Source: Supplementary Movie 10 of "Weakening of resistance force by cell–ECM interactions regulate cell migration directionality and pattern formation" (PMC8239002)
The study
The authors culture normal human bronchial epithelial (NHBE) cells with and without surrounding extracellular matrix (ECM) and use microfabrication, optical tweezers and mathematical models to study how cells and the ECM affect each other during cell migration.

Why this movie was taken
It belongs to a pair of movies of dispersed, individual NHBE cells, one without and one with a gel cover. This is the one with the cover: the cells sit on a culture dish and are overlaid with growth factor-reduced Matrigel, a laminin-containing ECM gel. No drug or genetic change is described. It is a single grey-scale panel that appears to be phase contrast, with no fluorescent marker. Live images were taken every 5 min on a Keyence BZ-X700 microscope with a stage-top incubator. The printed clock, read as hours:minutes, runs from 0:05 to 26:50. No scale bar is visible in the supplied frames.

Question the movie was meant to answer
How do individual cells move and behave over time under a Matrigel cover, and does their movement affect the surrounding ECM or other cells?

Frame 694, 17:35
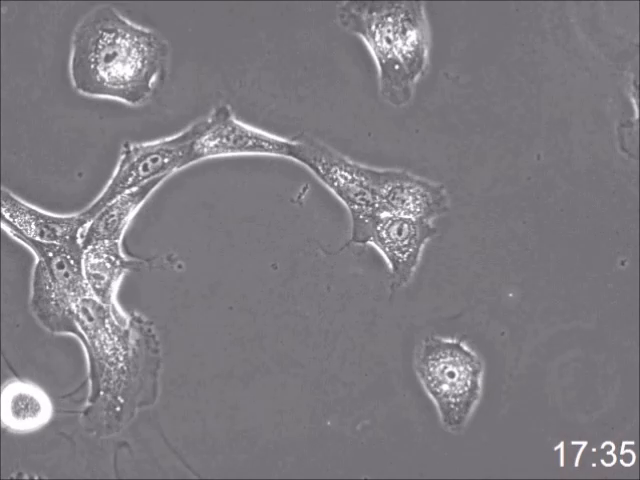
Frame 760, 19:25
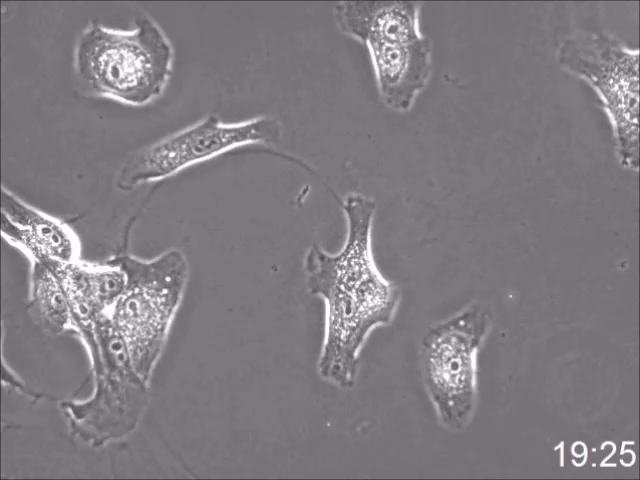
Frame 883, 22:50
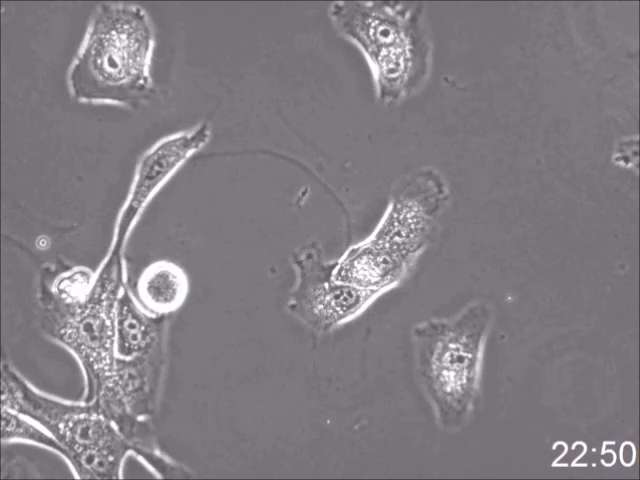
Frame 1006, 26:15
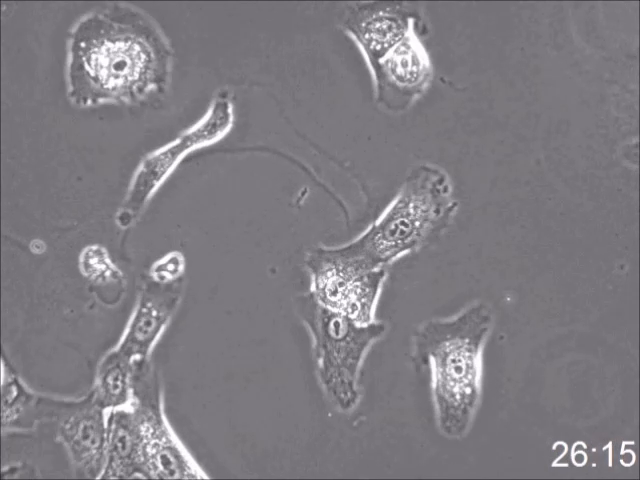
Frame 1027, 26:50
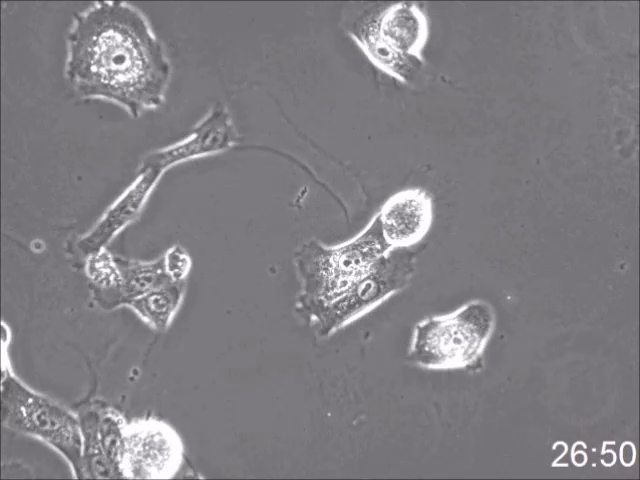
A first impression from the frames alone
The arch imprint keeps its shape while the cells attached to it let go, recoil, return and divide. Frames: the curve lies bare in part at 13:05 (frame 531), when the file has snapped. It is exposed again from 18:30, when the apex cell leaves the cluster, and is wholly empty by 20:50. Its apex and right limb look almost superimposable from 19:10 to 26:50. In that time the apex cell detached, the column withdrew, one cell travelled out and back, and the column recoiled by more than a cell length between 24:00 and 24:25. Established: a stretched retraction fibre should straighten or recoil when an end is released. Inference: the mark bears little tension. It behaves like a plastic crease, the wall of a parted channel, or the edge of a pocket where Matrigel has peeled from the dish. Track formation may be part of the authors' own result. The less explained point is how a soft gel holds a sharp curve for hours with no cell supporting it.

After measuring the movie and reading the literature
Empty cell tunnel in gel keeps its curve
The curved line left when airway cells move away under Matrigel is most likely the wall of the tunnel the paper already describes; in one arch it barely moved while empty late in the film, but it had shifted under the cells before that.

The key test could not be made: the wall is hidden by the cell until the moment the cell leaves, so a fast recoil would be missed. The claim that the curve keeps its shape also fails over the whole movie. From about 4 to 20 hours the line moved inward at 12 of 12 traced angles, by 11-14 pixels on the left limb (about 1.1 micrometres per pixel).

What survives is narrower. The bare arch is real. After 18.4 hours, with no cell on it, it moved more than one pixel in 0 of 27 comparisons. In the hour after a cell left, 22 of 26 angle-episodes stayed within about half a pixel. Earlier it was less firm: after releases at 3.6 and 8.1-8.3 hours, 10 of 10 angle-episodes drifted outward by 0.5-2.4 pixels. These are points along one arch in one movie, not independent samples. It is also not an imprint of the late cell arch: the left limb is traceable in the first hours and the apex is bare by 3.7 hours.

Returning cells do change the line. After late passages it had shifted by more than a pixel in 15 of 28 angle-passages, against 0 of 27 without a cell, and was sharper in 21 of 28, against 1 of 27. But the shifts go both ways, 10 outward and 5 inward, and come from about five transits. Focus changes may contribute to sharpness.

The line is best read as a tunnel wall. A fainter partner lies 24-29 pixels outside, about one cell width. Long-lived lines nearly vanish without gel: 193 versus 3235 pixels. A taut fibre would not keep a free hooked end. Partial plasticity of the gel as the cause is inferred; protease action or a fibronectin lining could also fix the shape. Elastic return was modest wall to wall: across the long cell-chain episode only 2 of 7 angles came back within a pixel.

Most of this is in the paper. The arrow in Fig. 3c marks this track, Fig. 3e shows a tunnel with fibronectin on its wall, and Supplementary Fig. 5 and Movie 17 show an emptied 3D path with the same paired edges. Plastic opening of channels, and permanent strain in basement-membrane gel, are known (PMC6175826). What remains is the time course of one empty wall. Beads in the gel and removal of the cells would settle the cause.

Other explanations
(1) Stretched retraction fibre or membrane tether, about 4%. Against: free hooked end with no cell on it at frame 815, a second parallel edge, about 27 h of life. Thin cell tails do lie along it at frames 883-889, so local overlap is possible. (2) Membrane or FN footprint on the dish rather than a gel wall, about 6%. Against: it moves up to 14 px relative to fixed specks. FN on the tunnel wall is compatible with the tunnel. (3) Gel peeled from the dish as a pocket, about 8%; Fig. 3e shows the tunnel open at the dish, so this differs little from a tunnel and phase contrast cannot separate them. (4) Proteolysis or FN lining, not plastic yield, fixing the shape: not excluded; the source finds brighter DQ-collagen signal round a tunnel and suggests MMPs. (5) Drift, focus or compression: rejected for the line; focus may add to fading and to some contrast changes.

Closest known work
Nearest: PMC8239002 (source, opened). Same: same track, field and tunnel reading, and persistence of an emptied path. Left as new: only the time course of the empty wall. PMC6175826 (opened at passages). Same: cells plastically open channels in basement-membrane-ligand gels, and pure basement-membrane gel keeps more permanent strain than their high-plasticity gels (10-30% across their gels). Differs: cancer cells in 3D, no hours-long trace of an emptied wall in the passages read. Not opened, abstract openings only: PMC8257581 (long-lived spatial memory in migration), PMC10431708 (fibroblasts leave membranous tubular tracks), PMC9498339 (cells make basement-membrane holes that expand).

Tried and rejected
Registering on one bright dot gave a false slow shift; replaced by consensus of specks. A one-frame ridge count did not separate gel from no gel (5979 versus 7327 px), because lamellipodial edges count; a one-hour persistence test did. My first claim that every later cell pushes the wall outward failed: over the whole movie 19 of 72 angle-passages went out by more than 1 px and 25 of 72 in (the latter include long occupations and some mis-traced angles). My first claim of about 12 px spring-back was narrowed, as the wall-to-wall test returned only 2 of 7 angles. The 54-episode aggregate in a check contains mis-detections and is not relied on. Movies 5 and 6 were too coarse. Searches found nothing closer.

